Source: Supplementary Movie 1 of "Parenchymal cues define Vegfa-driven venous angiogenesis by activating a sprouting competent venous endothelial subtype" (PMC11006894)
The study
The authors image trunk blood vessels in living zebrafish embryos, mainly in mutants with a Vegfa gain of function (such as flt1-/-), and ask how signals from the surrounding tissue, including spinal cord neural cells, affect vessel growth.

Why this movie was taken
It is part of the basic description of vessel remodelling in the trunk, where arterial and venous intersegmental vessels run between the ventral axial vessels and a dorsal longitudinal vessel. The embryo is Tg(-0.8flt1:RFP; flt4:mCitrine): red (flt1) marks arteries, green (flt4) marks veins. The movie description does not state the genotype; from the text it is probably flt1-/-, but this is not certain. Single panel; confocal time-lapse, shown as maximum projections of z-stacks, with tricaine in the medium. Two frames per hour, from 80 to 99.5 hours post fertilization (clock printed in hpf). Scale bar 20 µm.

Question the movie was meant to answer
How do the trunk vessels change shape and connections over this period, and which of the two markers does each vessel carry over time?

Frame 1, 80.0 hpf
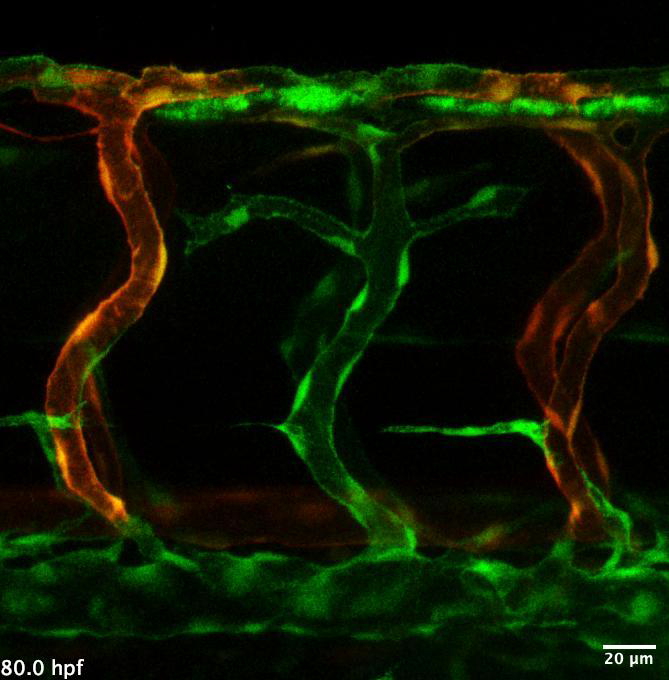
The trunk circulation carries blood from the dorsal aorta up arterial intersegmental vessels (ISVs), along the dorsal longitudinal vessel, and back down venous ISVs to the posterior cardinal vein. Endothelial cells can sprout, migrate and fuse to rewire this circuit. Vegfa drives sprouting, and Flt1 normally traps Vegfa as a decoy; in flt1 mutants, venous ISVs sprout beside the spinal cord and mostly join arterial ISVs, which wild-type veins were not seen to do (PMC5234075). The movie asks where new branches go and which reporter their cells carry.

At 80 hpf the basic circuit is already built. The central venous ISV carries flt4 reporter and joins the cardinal vein, with only a faint flt1 trace along one wall of its most dorsal stretch. The ISVs on either side carry strong flt1 reporter with some flt4 overlap, and the dorsal vessel is a mosaic of both. The venous ISV is sprouting: two flt4-positive branches leave opposite sides of its dorsal half and both end blindly. Their paired wall outlines suggest that lumens are forming, and the one with a spiky end looks like a migrating tip. Deeper and blurred, probably on the other body side, a branch carrying both reporters and a flt4-only one also start near the vein's dorsal end. Thin, flt4-bright processes near the midline and along the arterial ISVs are probably lymphatic precursors, which also express flt4, so this marker alone does not prove venous identity.

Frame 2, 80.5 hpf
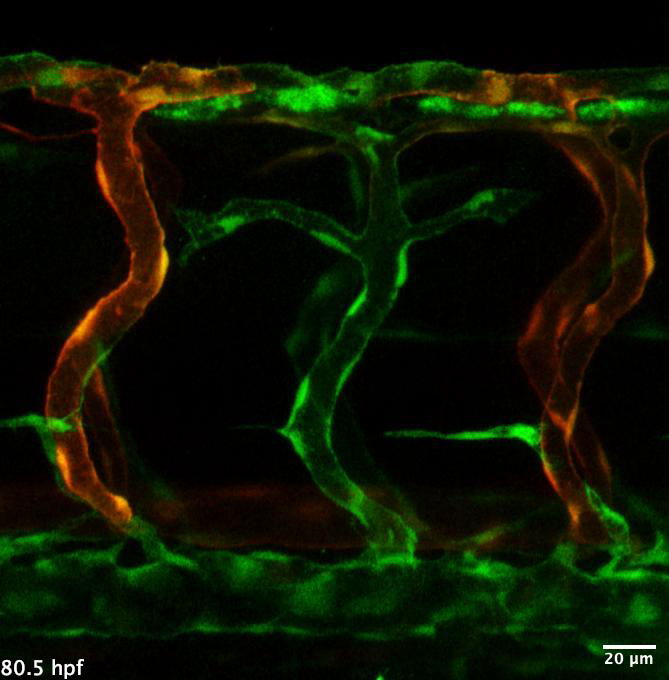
Both venous sprouts are still blind-ended, and their tip cells are probing ahead without having found a partner. The sprout facing the flt1-strong ISV has reshaped its leading edge: a short filopodium on its dorsal shoulder has gone, while its two forward protrusions have fanned out and lengthened by a few micrometres, and the bright cell body behind them has moved slightly the same way. The opposite sprout has also pushed its pointed tip a few micrometres outward. Losing a side protrusion while keeping forward ones fits actin-driven tip-cell steering, probably toward Vegfa, though one interval cannot show a lasting direction.

The first sprout's tip now lies close to the arterial wall, but a gap remains, and nearness in a projection would not prove contact anyway. Both sprouts still carry flt4 without obvious flt1 reporter. The established ISVs and the flt4-bright midline processes have barely changed, so the clearest change is at the sprout tips.

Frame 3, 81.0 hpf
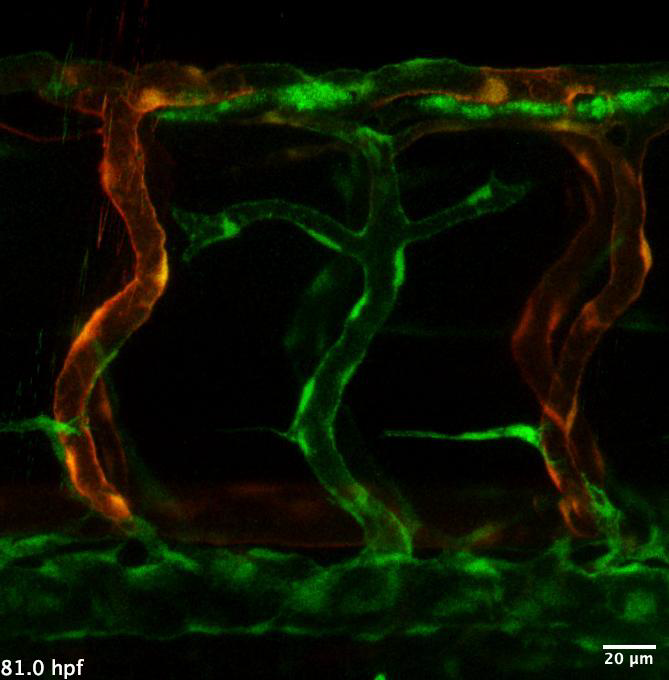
Both venous sprouts are still searching, and their tips are changing shape more than they are advancing. On the sprout facing the flt1-strong ISV, the flt4-bright cell body has become more compact, and the tip ahead of it has widened into a clear two-pronged fan. Its prongs have gained little net ground, and a gap to the arterial wall remains. The opposite tip has changed from a single spearhead to a fork, with a new dorsal spike while its forward point has drawn back slightly. Its earlier advance therefore now looks like part of a probing cycle. Forking of this kind probably reflects local actin protrusions competing before one direction wins.

A fine flt4-positive process near the midline, beside the venous ISV, also appears several micrometres longer, although it is faint. Streaks over the arterial ISV point to movement during scanning, so its small displacement is not evidence of remodelling. Neither sprout has gained obvious flt1 reporter.

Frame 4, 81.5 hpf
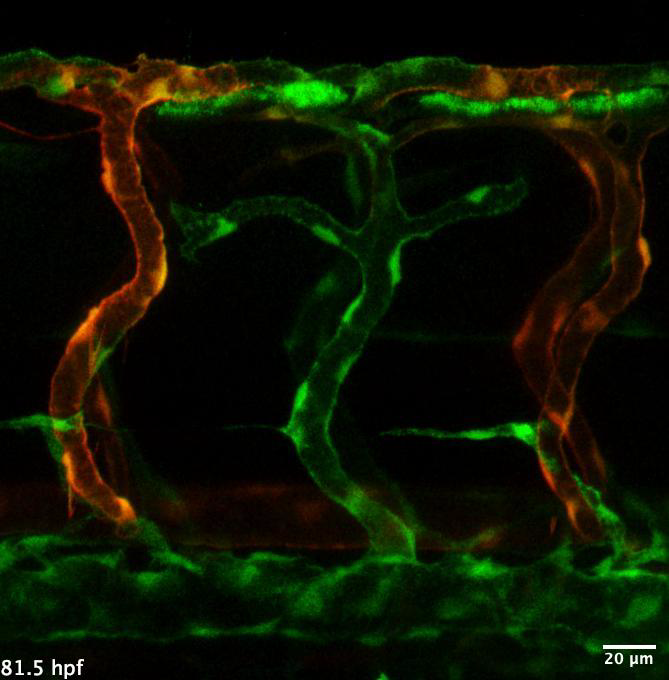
The opposite sprout has ended its fork: the tip cell has withdrawn the dorsal spike, and the sprout now ends in a blunter, rounded tip that reaches about as far as before. This supports the idea of short-lived protrusions that are tested and dropped, rather than steady advance. Its paired wall outlines can be followed close to the tip, so the lumen may extend nearly to the end, although blunting alone could give the same look and no flow is visible.

The sprout facing the flt1-strong ISV keeps its two-pronged fan and its gap to the arterial wall. Its ventral prong has only reshaped finely at the end, so this tip is holding ground. Near its base, a flt4-bright stretch has become shorter and plumper, probably a stalk-cell body changing shape.

Both sprouts remain flt4-positive without obvious flt1 reporter. The established ISVs keep their connections, and the fine midline process beside the venous ISV persists with little further extension.

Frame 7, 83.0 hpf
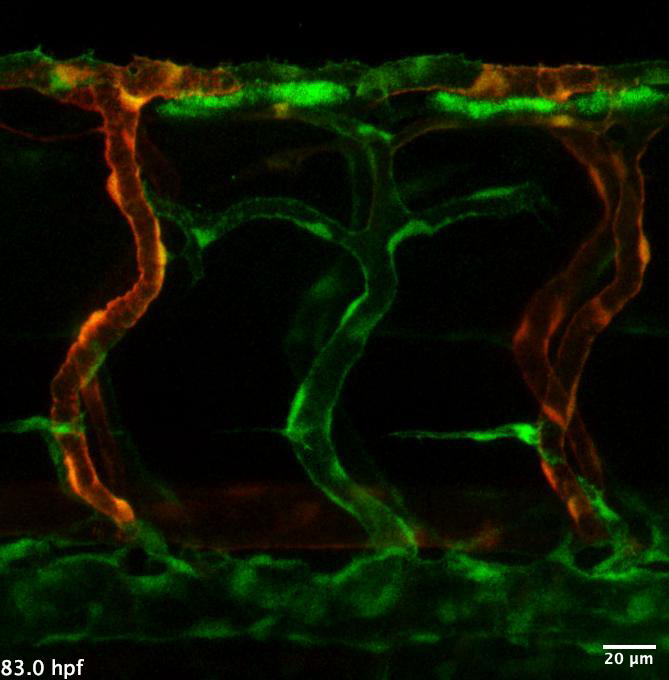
Both venous sprouts have moved from probing into real extension, and the one facing the flt1-strong ISV has probably touched it. Its dorsal prong has advanced roughly 10 µm and now overlaps the arterial wall without a visible gap, while its ventral prong has lengthened alongside. A fine flt4-positive projection also appears beside the arterial cell bulge between the prongs, possibly a second contact. This would be the first step of anastomosis, but a projection cannot prove junctions, and no continuous lumen or flow is visible.

The opposite tip cell has re-formed filopodia and advanced by a similar distance, its flt4-bright body stretching along the sprout. At its base, a flt4-bright cell body has moved up the venous ISV wall and turned into the branch, over about 10–15 µm. This suggests that the venous ISV is feeding migrating cells into the sprout, although proliferation may contribute too.

Both sprouts keep flt4 without obvious flt1 reporter, even where one meets the artery.

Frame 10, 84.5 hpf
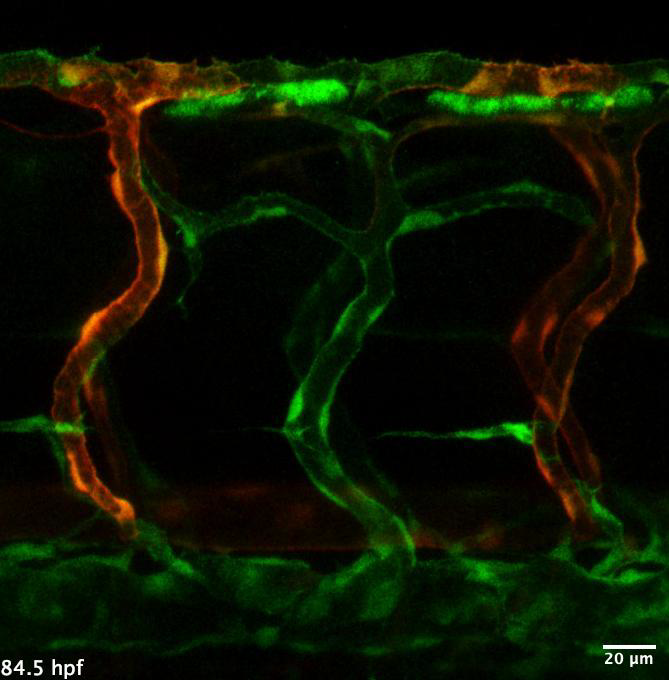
The second venous sprout has now also reached an arterial ISV, so the venous vessel may be linking to arteries on both sides. Its tip cell advanced fairly steadily, about 15 µm in 1.5 h, curving ventrally until it met the flt1-positive wall. Two arterial tubes overlap there, probably from the two sides of the body, and a flt4 patch already lay on them before the sprout arrived, so the true partner, or whether it has merely crossed over one, is uncertain.

The first sprout's arterial contact has persisted and shifted dorsally along the wall, making real anastomosis more likely. The fine projection beside the arterial bulge is no longer clear and was probably a transient filopodium. Meanwhile, the ventral prong has stretched into a longer, thinner process, still searching. A flt4-bright cell body has moved nearly 20 µm outward along this sprout, and another has filled out at the opposite sprout's base, supporting endothelial migration behind the tips.

Paired walls approach both contacts, but neither lumen continuity nor flow is shown. Both sprouts keep flt4 without obvious flt1 reporter. The parent vein is not uniform, however: the faint flt1 trace on its dorsal wall now runs ventrally to the first branch point, so a cell of arterial reporter profile probably still lines that stretch and has spread down it. The deeper double-positive branch is also elongating toward the deeper arterial ISV and has put out a ventral side prong.

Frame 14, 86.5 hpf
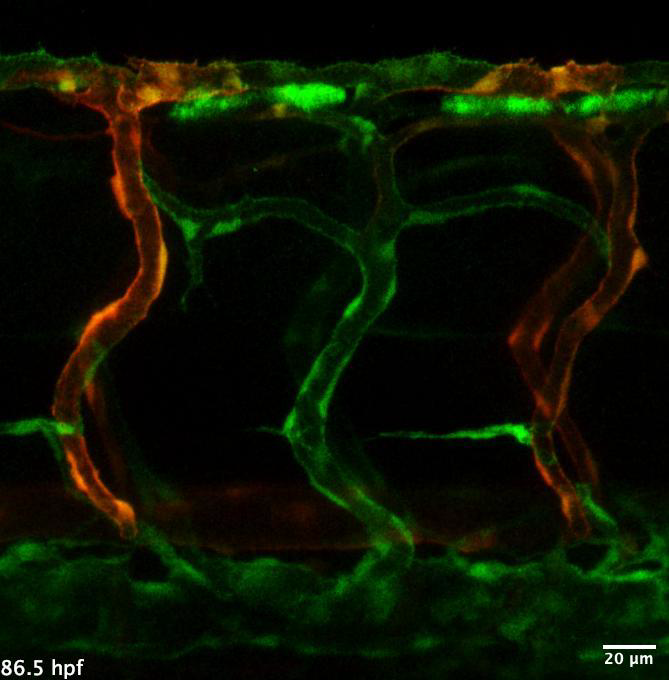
The venous ISV is probably adding cells to its new branches by division as well as migration. The flt4-bright cell at the base of the second sprout draws up into a compact wedge at the branch point by 85.5 hpf. Half an hour later two bright bodies lie there, one in the sprout and one in the parent vein wall, and by 86.5 hpf they have separated further. A second case appears lower in the same vein, at midline level: one body swells at 85.0 hpf, is two by 85.5 hpf, and these lie nearly 20 µm apart by 86.0 hpf. That order fits mitosis, though without a nuclear marker two overlapping cells moving apart remain possible.

The second sprout's tip, mostly within the first hour, crossed the first arterial tube and reached the wall of the neighbouring one, now its likelier partner. Paired walls run almost to the contact.

In the first sprout, the arterial contact persists while a flt4-bright body travels another 15 µm or so outward to the fork; the ventral prong thickens without lengthening. Neither sprout shows obvious flt1 reporter, and flow remains unproven. The deeper branch differs: it carries both reporters and now appears to reach the deeper arterial ISV, so new branches in this trunk do not all share the flt4-only profile.

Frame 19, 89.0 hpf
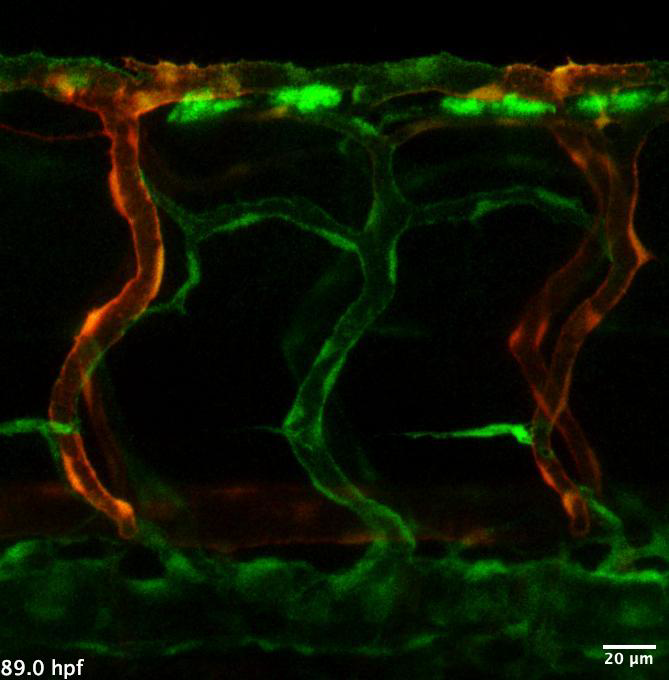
The first venous sprout has probably made a second contact with the same artery, so its fork may become a small loop. From about 87 hpf the ventral prong's tip sent a fine lateral process across the remaining gap of about 15 µm. It met the artery's projected outline by 88 hpf, then persisted and thickened, unlike the earlier transient filopodium. A flt4-bright body followed into the prong by nearly 20 µm, as expected if cell bulk follows an exploratory process. Contact in depth, a lumen through this link and flow remain unproven.

The parent vein keeps supplying cells in three directions. A flt4-bright body climbed its wall and turned into the first sprout, travelling roughly 25 µm. In the second sprout, the presumed daughter cell moved outward by just over 20 µm, while the body ahead of it advanced about 15 µm toward the arterial contact and then gave back some 5 µm. The other presumed daughter, left in the parent vein wall, crossed the branch point by 89.0 hpf and entered the vein's dorsal stretch. The faint flt1 trace there weakens from its ventral end as it arrives, as if a venous cell is displacing one of arterial profile. In earlier trunk remodelling, venous cells replace arterial ones in this way, without changing type (PMC6294260).

Neither branch has gained obvious flt1 reporter, so arterial contact has not visibly changed their venous reporter profile.

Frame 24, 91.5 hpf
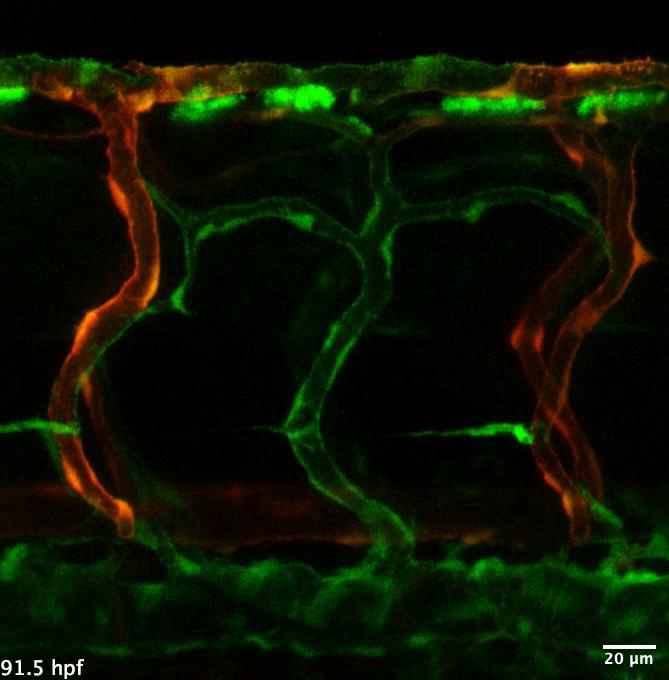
The new venous network is consolidating: both sprouts keep their arterial contacts, while cells rearrange within them and only short side protrusions still probe outward. In the first sprout's ventral prong, the flt4-bright body moves to the corner where the lateral process leaves for the artery, a compact wedge already by 89.5–90 hpf, and then stays there. A spur at this corner briefly throws a fine filament away from the artery near 91 hpf and draws it back. The prong behind thins, as expected when cell bulk moves forward. The second link persists, and flt4 signal now runs more continuously ventrally along the arterial wall, possibly as a process creeping over it. The thin prong shows no clear lumen.

The body that last entered this sprout has moved another 15 µm or so outward, so supply continues. In the second sprout, the proximal body rounds up but stalls, so migration there has slowed.

In the parent vein, the flt4-bright cell that crossed the branch point has settled in the lower part of the dorsal stretch, and by about 90 hpf the flt1 trace beside it has faded to background, surviving only nearer the dorsal vessel. Arterial flt1 reporter stays steady meanwhile, so bleaching does not explain this; replacement of an arterial-profile cell is likelier. The vein's width dorsal to its branches has not clearly changed, and flow is not visible. Neither branch shows obvious flt1 reporter.

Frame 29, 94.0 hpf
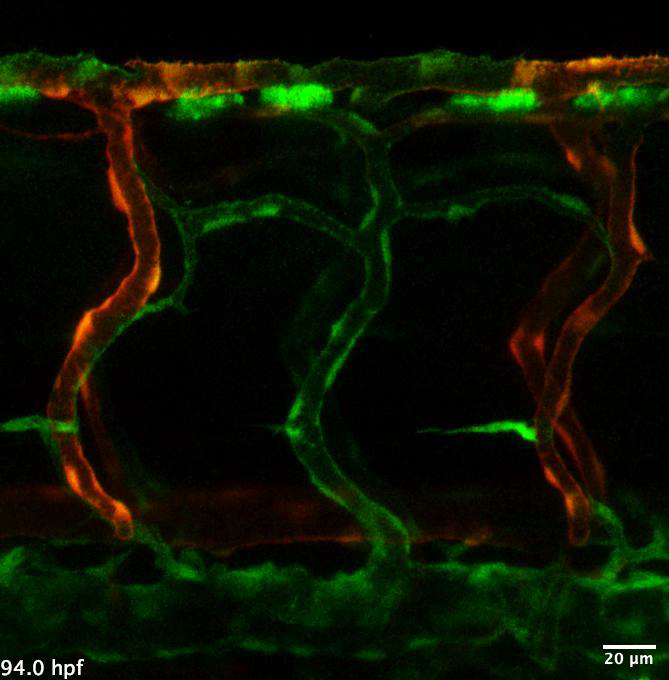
The venous branches are settling around their arterial contacts, with cells now redistributing inside the connections. In the first sprout's ventral prong, the flt4-bright wedge did not stay at the corner: by about 92.5 hpf it had flattened and spread into the side link, which has become thicker up to the artery. This probably reinforces the link with cell bulk, although a continuous lumen is still not shown. The body following in this sprout moved another 10–15 µm toward the fork, mostly in the first hour, then nearly stopped.

Migration in the second sprout is not one-way. Its proximal body stretched and slid back toward the parent vein by about 10 µm, then rounded up with partial recovery, while the distal body held at the arterial contact.

The dorsal vessel is also rearranging. Its flt1-positive stretch above the twinned arteries has drawn away from the central vein by roughly 8 µm over this interval, leaving flt4-positive wall behind it. The neighbouring flt1-positive stretch is edging the same way, so its cells are probably migrating along the vessel rather than switching reporter. Neither branch shows obvious flt1 reporter.

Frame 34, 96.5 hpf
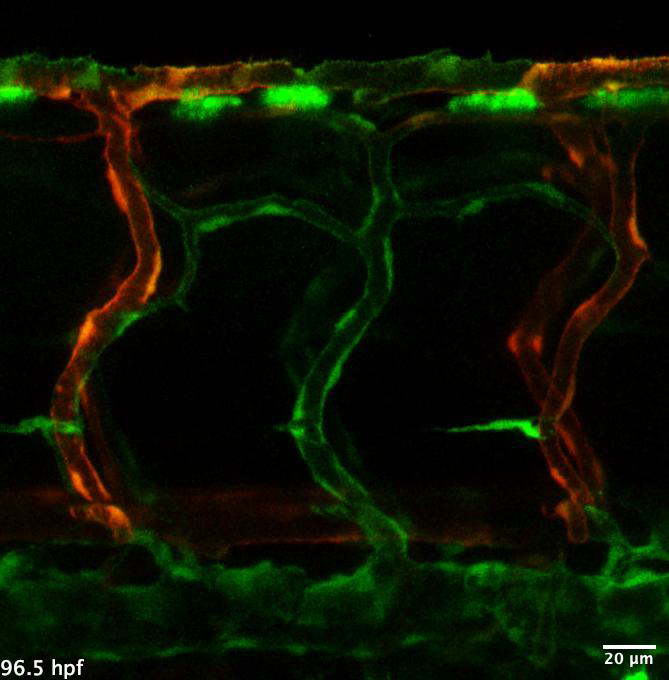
A venous cell has probably moved from the first sprout's side link onto the artery itself. The flt4-bright body spread along this link held its shape until about 94.5 hpf, then gathered toward the arterial end and, by 96.0 hpf, lay compactly over the arterial wall, 10–15 µm from where it started. It kept its flt4 signal there, so it may be incorporating into the artery or only crawling over it. The link's earlier thickening was therefore at least partly a passing cell body rather than lasting reinforcement, yet a thin link persists behind it. The ventral prong now shows fainter paired outlines, a hint of a lumen.

In the second sprout, the distal body slid about 10 µm back from the arterial contact by 95.5 hpf, while the proximal body crept about 6 µm outward and put out a short ventral filopodium near 95.5–96.5 hpf. The branch wall can therefore still probe. The contact survived, so it no longer depends on a bright cell body beside it.

The flt1-positive stretches of the dorsal vessel continue to shift slowly in the same direction. Neither branch shows obvious flt1 reporter, and the flt1 trace in the parent vein's dorsal stretch is now almost gone. The doubled vessel roots at 96.5 hpf probably reflect movement during scanning.

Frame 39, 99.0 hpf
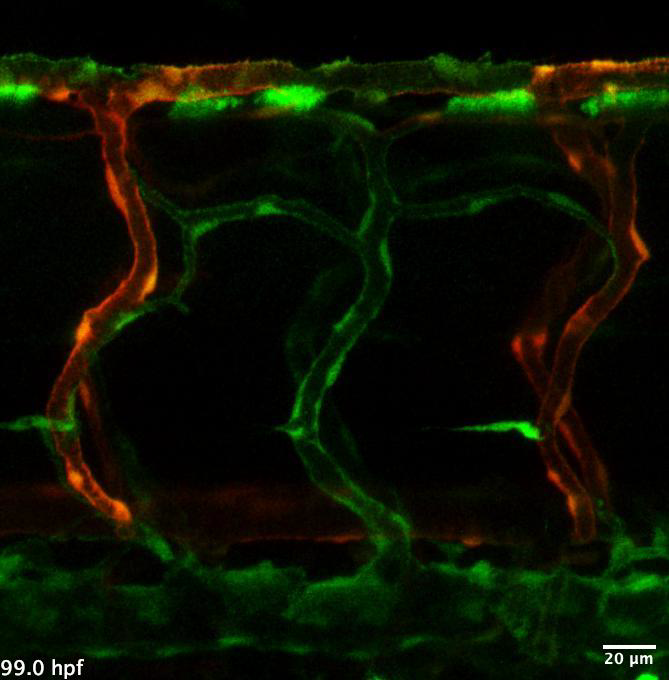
The new venous network has entered a quiet phase, with both sprouts keeping their arterial links and little cell traffic remaining inside them. The flt4-positive body that reached the artery shortened and stretched again but did not travel on. A stop here fits a cell settling at the junction better than one crawling freely along the vessel, though incorporation into the arterial wall is unproven. The bodies near the fork shifted by only a few micrometres, and the thin link behind them survived. Paired walls persist in the ventral prong, in keeping with a lumen, but still without evidence of flow. A short spur remains at the corner of the link, probably a leftover protrusion.

In the second sprout, the distal body crept roughly 7 µm back toward the arterial contact, partly reversing its earlier retreat, while the proximal body barely moved. The doubled vessel roots vanished by 97.0 hpf, confirming a scanning effect.

Neither branch gains flt1 reporter of its own, some 10 hours or more after contact. A faint, blurred flt1-positive structure does strengthen across the first sprout's ventral prong, reaching from the arterial side to just beyond it. Its blur and passage past the prong suggest a deeper process crossing behind, but marker overlap there is no longer clean. Arterial connection alone has therefore not produced a detectable arterial reporter signal elsewhere in the branches, although reporter delay and stable fluorescent protein could hide early changes.

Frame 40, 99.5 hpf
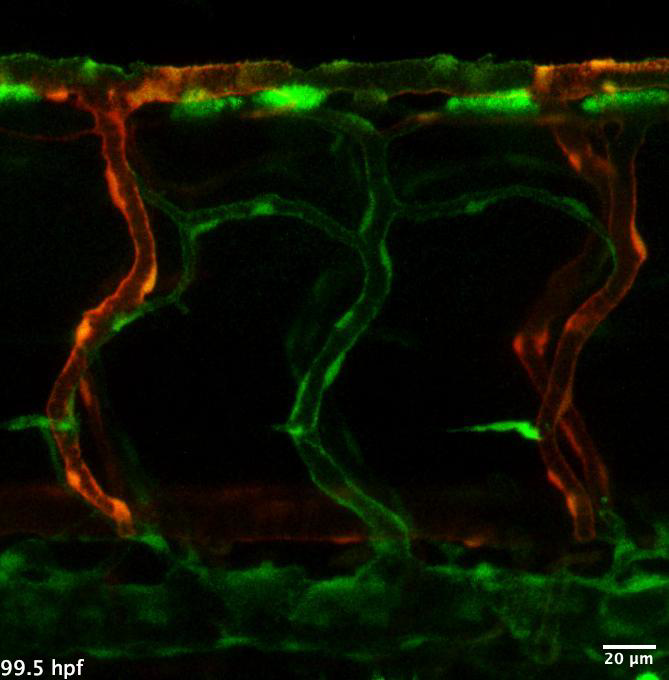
The new venous network ends the movie with its arterial links intact and only small cell adjustments inside them. In the second sprout, the flt4-bright distal body crept another 5 µm or so toward the arterial contact, completing its recovery from the earlier retreat, while the proximal body became more compact with almost no net travel. This fits endothelial cells shifting back and forth within an established branch rather than a new wave of extension. In the first sprout, the body at the artery and those near the fork stayed essentially in place, supporting the idea that the former has settled there.

Over the 19.5 h, one venous ISV has therefore sprouted both ways and apparently joined arterial ISVs on either side. Its branches keep flt4 without flt1 reporter of their own, and its dorsal stretch has lost the flt1 trace it once carried. A deeper branch with both reporters has also bridged to an artery, so the flt4-only profile is not universal. Paired walls suggest lumens along much of their length, but whether the connections carry blood remains unproven. Excess Vegfa may have driven this growth, but the movie alone cannot test that.

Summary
Blood normally climbs arterial intersegmental vessels (ISVs) to the dorsal vessel and drains through venous ISVs to the cardinal vein. Endothelial sprouting and fusion can rewire this circuit. At 80 hpf, one flt4-positive venous ISV already bore two blind sprouts in its dorsal half, probably beside the spinal cord. Their tips probed with short-lived protrusions until about 81.5 hpf, then extended. One sprout reached a neighbouring arterial ISV by 83 hpf. The other met arterial walls on the opposite side by 84.5 hpf and settled on its likely partner by 86.5 hpf. Flt4-bright cell bodies moved from the parent vein into both branches, and two cells probably divided between 85 and 86 hpf, one at a branch point and one lower in the vein. A presumed daughter then climbed past the branch point as a faint flt1 trace on the dorsal vein wall faded. The first sprout's ventral prong made a probable second contact at 88 hpf, forming a small loop. After that, only short protrusions probed outward, the last near 96 hpf. Cells shuffled both ways inside the branches, and one apparently moved onto the artery by 96 hpf. All links remained at 99.5 hpf.

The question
The movie answers this partly. Shape change is clear: two blind venous sprouts (80–81.5 hpf) become bridges to arterial ISVs on either side (86.5 hpf), one with a second link, and these persist (94–99.5 hpf). Markers are fairly clear too. Both branches stay flt4-positive without flt1 of their own, though a blurred flt1-positive process overlaps the loop after about 96 hpf. The parent vein is flt4-positive, but its dorsal wall carries faint flt1, clearest at 81–88 hpf and lost first near the branches. A deeper branch carrying both markers appears to bridge to the deeper artery by about 86.5 hpf. Arterial ISVs keep strong flt1. The dorsal vessel stays mosaic, its flt1-positive stretches shifting 15–20 µm along it. True fusion, continuous lumens, flow and the exact partner where arteries overlap are not resolved. Such venous sprouting is reported in flt1 mutants and not in wild type (PMC5234075), so the phenotype fits a mutant. With no control here, the movie cannot show that excess Vegfa or the spinal cord caused the growth.

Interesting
1. In the dorsal stretch of the parent vein, flt1 reporter fades to background by about 90 hpf, just as a flt4-bright cell arrives, while arterial flt1 stays steady. Displacement of an arterial-profile cell, as in earlier remodelling (PMC6294260), is likelier than bleaching or a switch in identity. Confidence is moderate. Photoconverting single cells there would test it.

2. A flt4-positive cell body crossed the side link and stopped on the artery by 96 hpf, without obvious flt1. It could be a venous cell joining an arterial wall, or one lying over it. Movement is fairly certain, incorporation is not. Imaging junctions (Cdh5, ZO-1) would help.

3. The flt4-bright midline process beside the twinned arterial ISVs holds its length to about 88 hpf, then shortens by roughly 28 µm by 99.5 hpf, and the fine process beside the venous ISV shrinks to a stub. Lymphatic precursors may be retracting. The main cell body stays bright, so dimming is unlikely, but focal drift could contribute. A lymphatic marker such as prox1a or lyve1b, with cell tracking, would help.

4. Flt4 signal in the arterial ISVs falls by about 15–20% from 86.5 to 99.5 hpf, while it falls only about 4% in the venous ISV and arterial flt1 holds. That argues against simple bleaching and fits arterial maturation, with moderate confidence. Flt4 transcript staining in unexposed siblings would separate these.

